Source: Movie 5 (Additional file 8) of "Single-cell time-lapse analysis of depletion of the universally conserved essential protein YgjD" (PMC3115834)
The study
The authors put essential Escherichia coli genes under an arabinose-inducible promoter (Para), switch expression off by moving cells from arabinose to glucose, and follow single cells as they grow into microcolonies. The main gene is ygjD; three other essential genes (dnaT, fldA, ffh) are depleted for comparison.

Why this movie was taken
It is one of these comparisons. The strain is Para-ffh; Ffh is part of the signal recognition particle system, which directs proteins into or across the cytoplasmic membrane. Cells pre-grown with 0.1% arabinose were placed on an LB agar pad with 0.4% glucose at 37°C. Single panel, greyscale transmitted light (looks like phase contrast, cells dark); no fluorescent marker. The caption gives one frame per 2 min and 120 frames, but this file has 200, so its timing, and to some extent its identity, is uncertain. No clock is printed. Scale bar 5 µm.

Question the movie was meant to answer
How do the growth, division, size and appearance of cells behave over time once ffh expression is switched off?

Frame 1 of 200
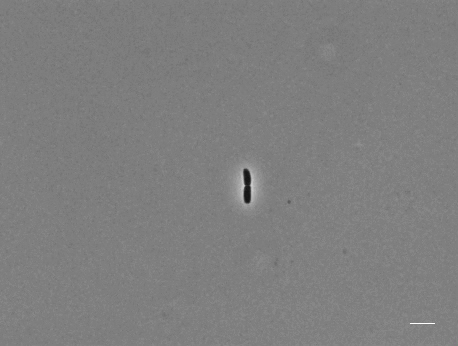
A single *E. coli* lineage is about to run down its supply of Ffh, the protein subunit of the signal recognition particle. Ffh, bound to 4.5S RNA, normally catches hydrophobic segments of inner-membrane proteins as they leave the ribosome and, through the receptor FtsY, delivers the translating ribosome to the Sec translocon. Glucose shuts down Para, so new Ffh synthesis should largely stop, but the existing protein persists and is diluted roughly twofold at each doubling. Any defect should therefore emerge gradually, over generations, as membrane insertion falls behind growth. The movie tests whether elongation, division or cell integrity then suffers first.

For now the founder looks healthy and is finishing a normal division. Two nearly equal halves, each about 3.5 µm long and a little over 1 µm wide, meet end to end at a deep midcell constriction, as expected when the FtsZ-based machinery has placed and closed a septum correctly. Whether the two cytoplasms are already separate cannot be told from this contrast. Both halves are straight-sided and uniformly dark in phase, which indicates dense, intact cytoplasm without visible lysis or bulging. Ffh carried over from growth in arabinose is probably still sufficient, though nothing here reports its level directly.

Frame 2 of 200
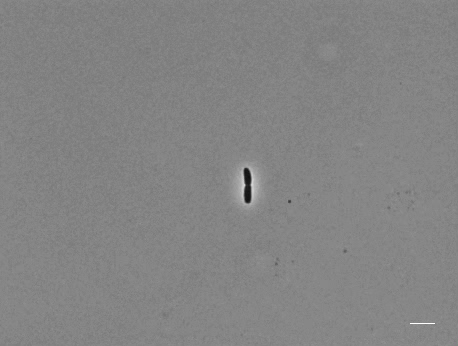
The pair shows no resolvable biological change over this single interval. The two halves still lie end to end, about 7 µm together, joined at the same deep midcell constriction, and both stay straight-sided and evenly phase-dark, so their envelopes appear intact. Any added length is too small to separate from the sharper focus, which also makes the constriction edges unreliable as evidence of further septal closure.

This is uninformative about Ffh rather than evidence that growth has slowed. If frames are about 2 min apart, even a fast-growing *E. coli* in LB at 37°C would lengthen by only around 5%, and inherited Ffh would be diluted by about the same small fraction. Membrane-protein targeting is therefore probably still near its starting capacity.

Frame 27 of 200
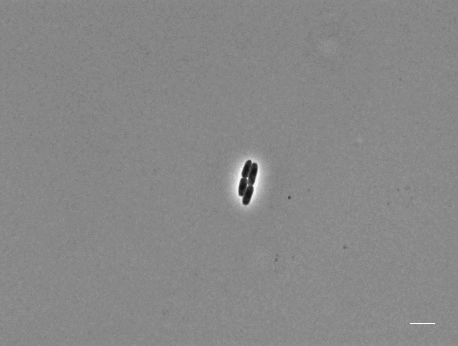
The lineage has completed one more growth and division cycle, so inherited Ffh still seems to support membrane assembly and septation. The original pair came apart and slid alongside each other, which shows that their septum had closed. Elongating sisters confined under agar probably push against each other until the end-to-end contact slips. The slightly longer sister then constricted at midcell first and the other followed within a few frames, giving four cells of about 3.5–4.3 µm, near the starting size. Whether the newest septa are sealed is unclear.

Summed cell length has slightly more than doubled over 25 frames, slowly at first and then faster, probably as the cells recovered from transfer to the pad. Pre-existing Ffh should now be roughly halved if its synthesis has stopped. The cells show no filamentation, bulging or lysis, so any shortfall in targeting is not yet limiting. Converting this to a doubling time is unsafe: 2-min frames would give about 44 min, slow for LB.

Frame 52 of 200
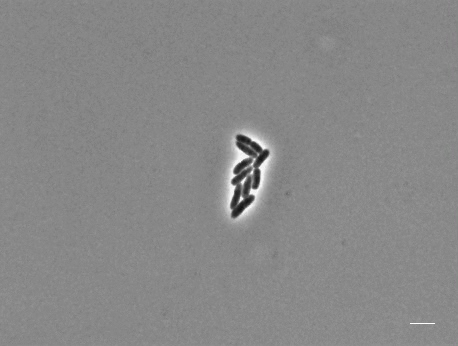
The lineage is growing faster while still dividing, so inherited Ffh is apparently not yet limiting. The four cells all constricted by about frame 39, giving eight. One of the longer daughters then seems to have divided again by frame 44. There are now about nine bodies, and the longest, at the two ends of the colony, reach about 6 µm; one is clearly constricted.

Summed length has risen nearly threefold, against slightly more than double over the previous 25 frames, which supports recovery from transfer as the reason for the slow start. Growth since frame 1 is about sixfold, so without new synthesis roughly one-sixth of the starting Ffh would remain per unit of cell mass. SRP may have spare capacity, or Para may leak.

After frame 39 the two parallel files buckled at cell-cell junctions, first near one end. Elongation against neighbours and agar adhesion probably drives this folding. The cells themselves stay straight, without bulging or lysis; their slightly paler interiors accompany a focus shift.

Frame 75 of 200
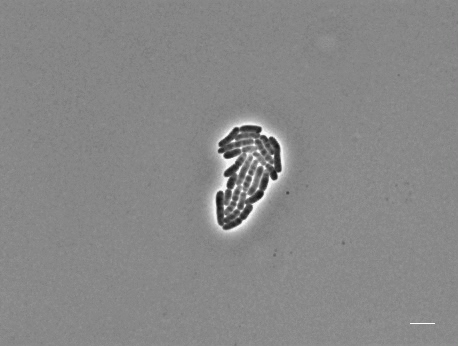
The lineage is still growing exponentially and dividing, with no sign yet of a limit from Ffh depletion. Three cells along the left flank and one at the upper end split by frame 56, making about 13 cells, and central cells followed to give about 16 by frame 60. By frame 71 many were constricting again. Roughly 30 or more bodies are now present, counting constricted halves. Covered area rose about 2.6-fold, a doubling in roughly 16 frames, essentially the rate of the last interval. Relative to frame 1, growth is near twentyfold, so without new synthesis about 5% of the starting Ffh concentration would remain. Spare SRP capacity or leaky Para becomes a stronger possibility.

Short interior cells show septation keeping pace. The longest edge cells, about 6–7 µm, lack clear constrictions but are probably just late in their cycle, since the one at the right edge lengthened steadily from about 4 µm after frame 63.

Elongation has pushed the buckled files into a compact patch of aligned cells. Paler interior cells probably reflect overlapping phase halos, not thinner cytoplasm.

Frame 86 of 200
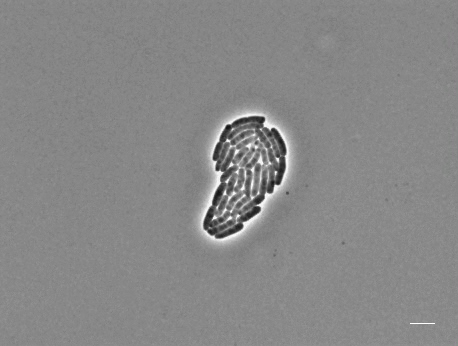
The lineage keeps growing and dividing, and the long edge cells now show that septation is intact. The right-edge cell, about 7 µm in frame 75, pinched in two by about frame 81, and the long cell flanking the lower left also split. This confirms that they were late in the cycle rather than starting to filament.

The cell capping the upper end lengthened from about 4.3 to 6.8 µm, still a doubling in roughly 17 frames. The covered area rose about 1.5-fold, a doubling in 19–20 frames against about 16 before. Closing gaps between cells lowers the area figure, so this is only a first hint of slowing. Without new synthesis, Ffh would now be near 3–4% of its starting concentration, yet no cell bulges or lyses.

Interior cells finished many of the pending divisions and are elongating again. One evenly pale interior cell of about 6.4 µm is an exception: it lengthened only slightly since frame 77 and shows no constriction. Interior growth probably pushed neighbours outward, partly filling the notch in the colony flank.

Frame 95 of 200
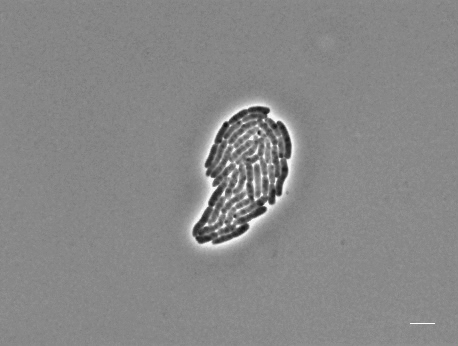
The lineage keeps elongating and closing septa, but growth may be easing slightly. The cell capping the upper end, about 6.8 µm long in frame 86, pinched into two daughters of a little over 4 µm by about frame 91, again without filamentation. Undivided edge cells lengthened from about 5.5 to over 7 µm, roughly 1.3-fold in nine frames, which implies a doubling in about 22–24 frames against 17 before. Covered area rose by a similar factor. Measurement error could explain much of this difference, so it is only a hint that membrane assembly is becoming limiting; crowding or nutrients are alternatives.

The lower right-edge cell now bends near midcell, probably from an advancing constriction and pressure from neighbours. Without new synthesis, inherited Ffh would be near 2–3% of its starting concentration, yet no cell visibly bulges or lyses. A small dark body that persists among the upper interior cells could be a minicell, a tilted pole or debris.

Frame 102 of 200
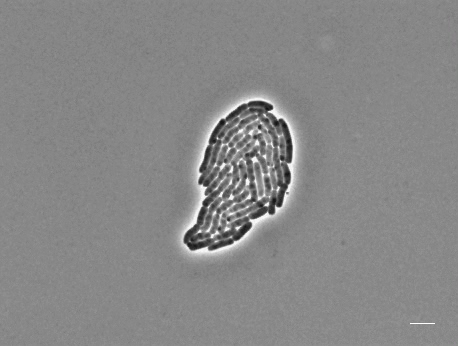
The lineage is still converting elongation into division, so septation continues after about 5–6 doublings' worth of Ffh dilution. The lower right-edge cell, bent at midcell in frame 95, resolved into two daughters by about frame 101, confirming that its kink was an advancing constriction. The long cell on the lower flank split into two of about 5 µm, which now meet at an angle, probably because growth and neighbour pressure rotate them about the new poles.

Covered area rose roughly 1.2-fold in seven frames, a doubling in about 25 frames. That continues the slower pace of the last interval and strengthens the hint of slowing, though crowding remains an alternative to limiting membrane insertion.

Cell interiors are changing too. Several interior cells now hold compact dark spots, about four times the share of interior area seen at frame 86, which would fit protein collecting in the cytoplasm, though their content is unknown. The evenly pale interior cell shows none; it has stayed near 6.5–7 µm since frame 86 without constricting, so it probably stalled before its neighbours. The upper right-edge cell has reached about 8.5 µm without a clear constriction and may be late in dividing. No cell visibly bulges or lyses.

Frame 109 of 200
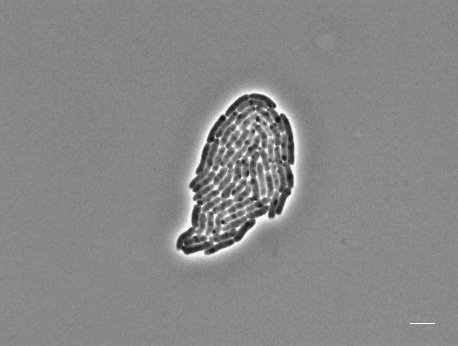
The cells keep elongating, but the slowing has become more consistent. Traceable edge cells, including those capping the upper end, lengthened only about 1.1–1.15-fold in seven frames, and covered area rose by a similar factor. That implies a doubling in roughly 35–40 frames, against 25–27 before, though the measurement error is large. The outermost cells slow too, which makes simple crowding less convincing. A growing shortfall in membrane-protein insertion would fit, but local nutrient depletion remains possible and Ffh is not measured.

The upper right-edge cell has reached about 10 µm without a clear constriction, strengthening the case for delayed division there. The pale interior cell also remains undivided at about 7 µm and barely lengthened. Most neighbours remain short, so division has not failed across the colony.

Expansion pushes cells out along the left flank and opens the junction at the lower tip. More interior cells show small dark spots; these could be cytoplasmic changes, tilted poles or focus effects. No cell visibly bulges or lyses.

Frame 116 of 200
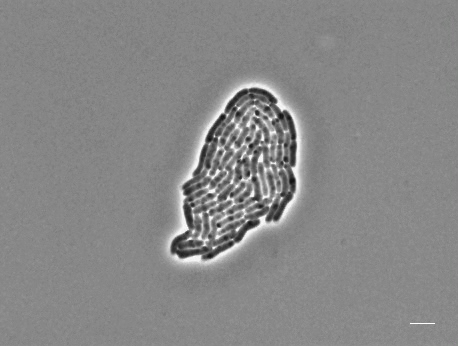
The lineage keeps growing, but at the slower pace reached before. The cells capping the upper end lengthened only about 1.1-fold in seven frames and covered area rose by roughly 1.1–1.15-fold, again a doubling in about 35–45 frames. The reduced rate therefore looks sustained, as expected if scarce SRP limits membrane-protein insertion, though nutrient depletion could do the same.

Septation is still working: the upper right-edge cell, undivided at about 10 µm, now shows a break near its middle, so its division was late rather than blocked. Whether the septum has sealed is unclear. The pale interior cell stays at about 7 µm, neither dividing nor measurably lengthening, and a gap has opened at its upper pole as neighbours shift.

Growth still pushes cells outward along the left flank by 1–2 µm. The small dark spots persist in many interior cells. Protein aggregates from failed targeting are one possible cause, but phase contrast cannot distinguish these from tilted poles or cell overlap. No cell visibly lyses.

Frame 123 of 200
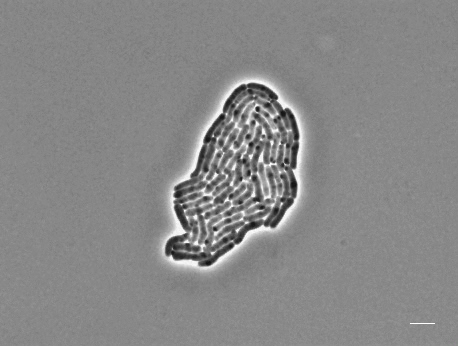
The lineage is still growing at the reduced rate rather than arresting. The cells capping the upper end lengthened about 1.1-fold in seven frames and covered area rose by a similar factor, again a doubling in roughly 35–45 frames. The break in the long upper right-edge cell has persisted, leaving two bodies of nearly 6 µm that meet at a slight angle, so its late septum has probably closed. The pale interior cell remains undivided at about 7 µm.

More cells now contain a compact dark spot, often near a pole, and many spots keep their place within the cell from frame to frame. Some also appear in edge cells, which makes overlap or tilted poles less likely for those. Dense polar inclusions of mistargeted membrane proteins would fit Ffh loss, but focus may sharpen them and their composition is unknown.

Interior elongation pushed the left-flank cells out by nearly 2 µm and swung the edge cell below them outward. No cell visibly lyses.

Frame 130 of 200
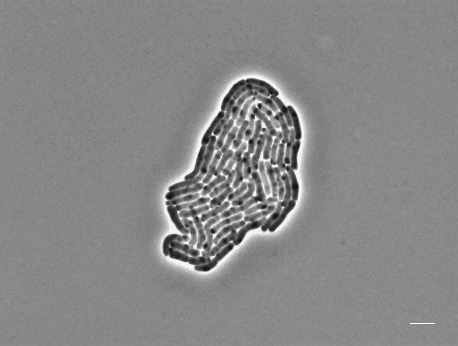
The lineage is still adding mass and dividing, but the slowdown is deepening. Covered area rose roughly 1.1-fold in seven frames, a doubling in about 50 frames against about 44 over the previous interval. Limiting membrane-protein insertion remains plausible, as does nutrient depletion.

Septation still works at this pace: at the lower tip, an edge cell of about 7.5 µm pinched in two by frame 130. Slow growth therefore delays division without blocking it.

The pale interior cell stays near 7 µm and stands out more from its darker neighbours. Because it keeps its outline but barely grows, it has probably lost cytoplasmic density and stalled, though halo from adjoining cells may exaggerate its paleness.

Dark spots persist in many cells, including edge cells, and some look more distinct, consistent with stable dense inclusions. Interior growth pushed the left flank outward again. Cells remain rod-shaped, without widespread filamentation or visible bursting.

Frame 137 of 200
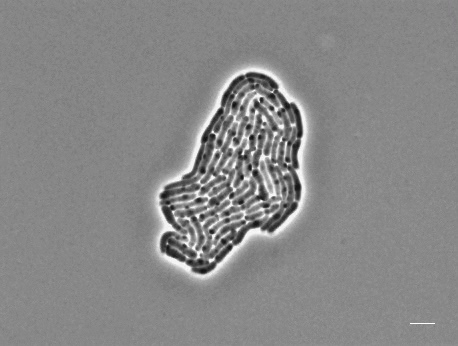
The lineage is still adding mass, more slowly again. Covered area rose only about 1.07-fold in seven frames, a doubling in roughly 70 frames against about 50 before. Traceable right-edge cells lengthened by only about 3–5%, near the measurement limit. Without new synthesis, inherited Ffh would now be near 1–1.5% of its starting concentration, so continued growth suggests leaky Para or some SRP-independent membrane insertion. In other *E. coli* work, Ffh-depleted cells kept growing at about a fifth of the normal rate and still targeted some inner-membrane proteins [PMC7844537]. Nutrient depletion could still contribute to the slowing.

Division goes on despite the slow growth: the bent edge cell at the lower tip, nearly 9 µm long in frame 130, separated into two by about frame 133.

Expansion is uneven: aligned interior cells pushed the upper end and left flank out by about 1.2 µm each, while the right edge barely moved.

The pale interior cell remains near 7 µm and undivided, outlasting small focus changes, so a stalled, less dense cell is likely. Polar and midcell dark spots persist, still consistent with stable inclusions, and no widespread filamentation appears.

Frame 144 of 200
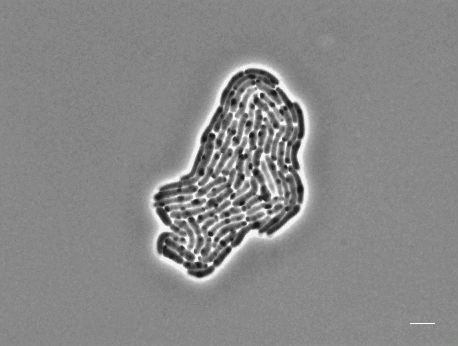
The lineage is still gaining mass, but very slowly: covered area rose only about 1.05-1.08-fold in seven frames, a doubling in roughly 60-100 frames. That overlaps the last estimate, so growth has not clearly slowed further. Inherited Ffh barely dilutes at this rate; if Ffh is limiting, its dilution would itself slow as growth slows, allowing a gradual decline rather than a sudden stop.

Expansion follows cell alignment. Parallel cells in the left flank point outward and advanced by about 1 µm, and longitudinal files pushed the upper end by about 0.8 µm. Right-edge cells lie along the border, which moved less, probably because their own elongation adds little outward push.

Dark spots keep their places at poles and midcell. In other *E. coli* work, aggregates collect in such nucleoid-free regions, which fits mistargeted protein, but dense cytoplasm between nucleoids could look similar. The pale interior cell remains undivided at 7-7.5 µm, without visible rupture.

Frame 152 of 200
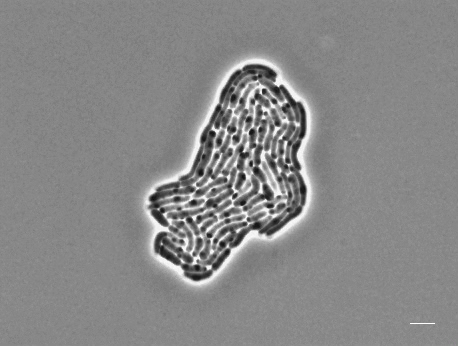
The lineage is still gaining mass, but the pace keeps slipping. Covered area rose roughly 1.06-fold in eight frames, a doubling in about 90 frames against about 75 before. A gradual fade would fit residual Ffh from leaky Para or SRP-independent insertion supporting less and less membrane assembly, but declining nutrients could look the same.

Division has still not stopped: an interior cell near the upper end and another in the curved lower files, both elongated in frame 137, had separated into daughters by frames 148–152.

The left flank and upper end again advanced by about 1 and 0.8 µm. The right edge moved by only about 0.4 µm. Beside the cell capping the upper end, the junction with the next edge cell has opened into a notch, probably because interior growth pushes neighbours apart faster than the border cells elongate to fill the perimeter.

Dark spots largely keep their places within cells, still consistent with stable inclusions. The pale cell remains undivided and is fainter, and no filamentation or lysis is evident.

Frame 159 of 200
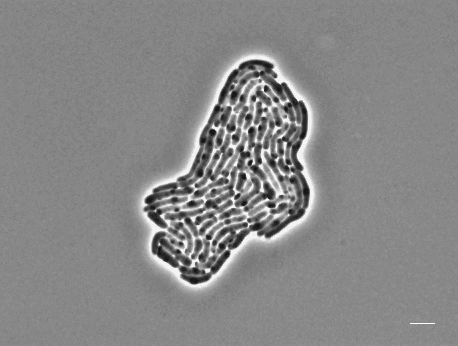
Some cells now lose their contents while the rest of the lineage grows slowly. Just inside the lower right edge, a slender cell that was continuous and dark in frame 153 turned pale by frame 154, leaving a ghost with a few small dark granules. Beneath the left edge, another cell paled by about frame 158 and likewise left two compact dark bodies. Loss this fast points to a breached envelope and escaping cytoplasm, so these are probably lysis events. The granules staying behind suggest that the dark spots are solid inclusions rather than merely condensed cytoplasm.

Weakened membrane assembly could make envelopes fail, but neither envelope nor Ffh is labelled, and most cells stay dense.

Covered area rose only about 1.06-fold in seven frames, again a doubling in roughly 90 frames. The upper end and left flank each advanced by about 1 µm. At the upper end, the capping cell slid along and lifted away from the cell beneath, exposing that neighbour's pole as a step.

The pale cell, which faded gradually instead, stays undivided at about 7 µm. A very short, dark body among the central cells persists; it could be a minicell or an upright rod.

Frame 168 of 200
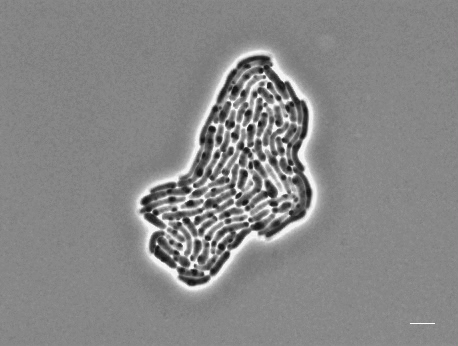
The lineage is still adding mass, but growth has dropped further. Covered area rose about 1.04-fold in nine frames, a doubling in roughly 150 frames against about 90 before. If Ffh is the limit, cells this slow dilute what remains very little, which would let weak membrane assembly continue for a long time; nutrient decline could still look the same.

The two cells that emptied by frames 154 and 158 stay pale and do not recover, and their dark granules remain in place. That supports a permanent loss of cytoplasm around solid inclusions.

Growth pressure again acts along cell alignment: the upper end and left flank advanced by about 0.6–0.8 µm, the lower tip and right edge by about 0.4–0.6 µm. Beneath the capping cell, the step exposed at frame 159 has shrunk as the next edge cell moved up along the border, so the slipped contact is still rearranging.

Dark spots remain at poles and midcell in most living cells, and several cells are wider around a spot than elsewhere, so the even rod outline is being lost. The pale undivided cell and short dark central body persist, and no widespread filamentation is evident.

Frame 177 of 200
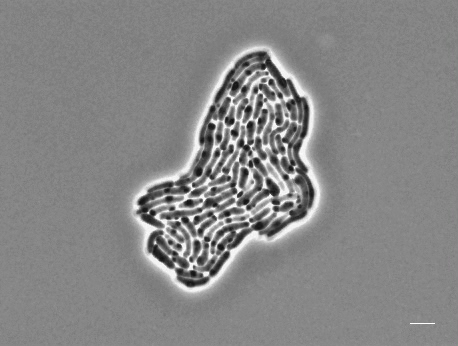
The lineage still adds mass, at about the same very low rate. Covered area rose about 1.04-fold in nine frames, a doubling in roughly 165–175 frames, close to the last interval. Whether this reflects weak membrane insertion with little Ffh or declining nutrients still cannot be separated here.

Interior elongation pushed the upper end and left flank out by about 0.8 µm each, while the lower tip moved only about 0.2–0.3 µm. Beside the capping cell, the neighbouring edge cell slid up until its pole came level with the cap. This closed the step exposed at frame 159, so border contacts still slip as growth pressure builds.

Dark spots persist within many cells without clearing. The pale undivided cell keeps a faint outline. The grainy patch just inside the lower right edge is what remains of the cell that emptied at frame 154, and its granules are still there, as are those beneath the left edge. No fresh rupture or filamentation is visible.

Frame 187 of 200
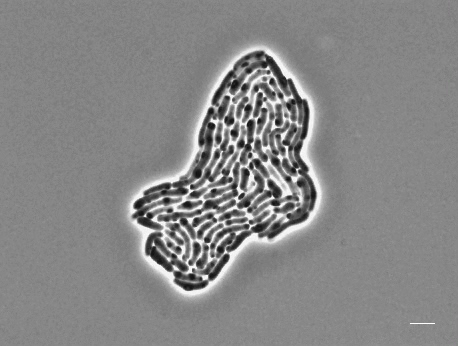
The lineage is still adding mass, but only just: covered area rose about 1.03–1.04-fold in ten frames, a doubling in roughly 180–220 frames. This is at or slightly below the last estimate. Gradual loss without a sharp stop fits membrane insertion limited by scarce Ffh, although a nutrient-poor pad would look much the same.

Growth pressure is now being relieved in different places. The left flank and lower tip advanced by about 0.6–0.8 µm, while the upper end, previously among the fastest, hardly moved. At the lower right border, the pole of one cell has emerged beside its neighbour as a small step, another sign that side contacts slip.

The emptied cell inside the lower right edge has not recovered, and its remnants are being squeezed between neighbours. Dark spots now take up nearly 8% of the deep interior, only slightly more than at frame 168, so their build-up is levelling off as growth fades. Many interior cells are curved or wider around a spot, so rod shape is only partly kept, without widespread filamentation.

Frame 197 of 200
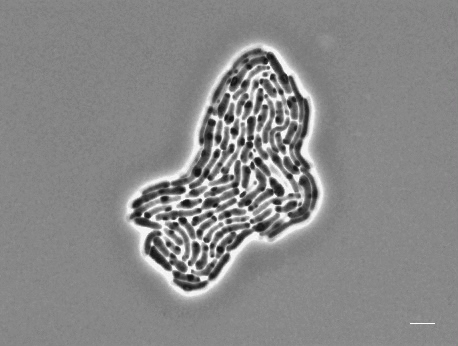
The lineage is close to a standstill but not fully arrested: covered area rose only about 1.02–1.03-fold in ten frames, a doubling in very roughly 220–310 frames. The movement is near the measurement limit, yet it continues the gradual decline. The left flank still advanced by about 0.6 µm, carrying the edge cell beneath it outward, and the upper end and right edge by about 0.4 µm. Remaining elongation therefore acts mainly along the aligned files.

Interior dark spots keep their places and contrast. Left-flank edge cells look fainter, which could be a focus shift or loss of density. The pale undivided cell has nearly faded to the brightness of the gaps, and the remains of the emptied cells persist.

Over the whole movie, growth slowed over many generations while division continued well into the slowdown, inclusions accumulated and a few cells emptied. That fits membrane assembly failing gradually as Ffh is diluted. Wild-type microcolonies on the same glucose pads pass this size while still doubling about every 11 frames and show no such spots, which argues against crowding or local nutrient exhaustion alone, although they reach that size in fewer frames.

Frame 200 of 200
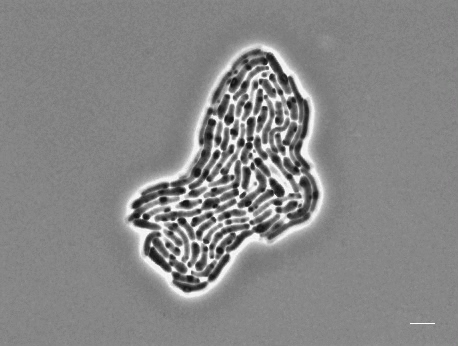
The lineage ends nearly stationary, with no resolvable growth over these last three frames. The left-flank tip shifts by at most about 0.2 µm and the other borders hold their positions, within frame-to-frame variation, so this cannot distinguish very slow growth from complete arrest. No new septum, bulge or rupture appears.

Compact dark spots stay at the same sites inside most cells, consistent with stable inclusions, although their composition remains unknown. The long pale interior body is now almost as bright as the gaps between cells. Since it was an outlined, evenly grey cell that faded step by step, an emptied cell envelope is the likeliest reading, not a gap that opened between neighbours.

Growth failed before division did: cells were still completing septa up to about frames 148–152, well after growth had slowed several-fold. That order fits gradual Ffh dilution limiting membrane assembly, but a contribution from time-dependent nutrient loss remains possible.

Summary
Ffh, with 4.5S RNA, delivers ribosomes making inner-membrane proteins to the translocon. Glucose should stop new Ffh synthesis, leaving growth to dilute the old protein. Ffh itself was never visible here.

One dividing *E. coli* grew slowly at first, then exponentially to about 30 bodies by frame 75. It was fastest around frames 27–73, doubling in about 15–16 frames, with division keeping pace. Growth then slowed continuously: doubling took about 20 frames by frame 86, 25 by frame 102, 40–45 by frames 116–123, 70 by frame 137, 90 by frame 152 and over 150 by frame 168. By frames 197–200 the colony was nearly stationary. Compact dark spots spread from about frames 95–102, occupying under 0.5% of the deep interior at frame 86 and about 7.5% at the end. Two cells abruptly lost density by frames 154 and 158.

By area, biomass rose roughly 100-fold, so unreplenished Ffh would be near 1%. At 2 min per frame, clear slowing would begin near 3 h and the movie end near 6.6 h, but that interval is uncertain. In other work, Ffh depletion took 2.5–3.5 h in culture [PMC2817740].

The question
The movie answers this largely. Growth declined gradually after about five doublings and almost stopped by frame 200. Division was delayed but not blocked: the roughly 10 µm edge cell of frame 109 had split by frame 123, and others divided by frames 130, 133 and 148–152. Cells did not filament widely, unlike the description of DnaT depletion, and did not lyse en masse as in the FldA movie; only a few emptied. Many interior cells ended curved and uneven in width, with dark spots. Wild-type MG1655 on the same glucose pads passes this size still doubling about every 11 frames and without such spots, and two other strains of the study that also slow on glucose lack the spots too. Crowding or local nutrient exhaustion alone is therefore unlikely, and the spots are not just a mark of slow growth. There is no Ffh readout or arabinose control of this strain, the wild type reached that size in fewer frames, and the file's identity is uncertain.

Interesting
1. Dark spots spread as growth slows and keep their places, and dark granules stay behind when cells empty (frames 154–200). That favours solid inclusions, perhaps aggregated membrane proteins, over condensed cytoplasm. In other work, SRP loss induces the heat shock response [PMC7844537]. Their composition is unknown. Imaging IbpA-GFP with a DNA stain, with and without arabinose, would test this.

2. Growth declines smoothly rather than stopping abruptly. Growth-limiting Ffh might slow its own dilution, with Para leakage or SRP-independent insertion sustaining a residue; Ffh-depleted cells elsewhere kept growing at about a fifth of the normal rate [PMC7844537]. Tagged functional Ffh, followed in single cells under fresh medium flow, would test this; restoring arabinose would test reversibility.

3. Cells fail in two ways. One evenly pale cell without spots almost stopped elongating from about frame 86, stayed near 7 µm undivided and faded step by step to gap brightness. Two others emptied within one to a few frames. The first may be a stalled cell slowly losing its contents, the others probable lysis; my confidence is moderate. Propidium iodide, a membrane dye and a constitutive cytoplasmic fluorescent protein would distinguish them.

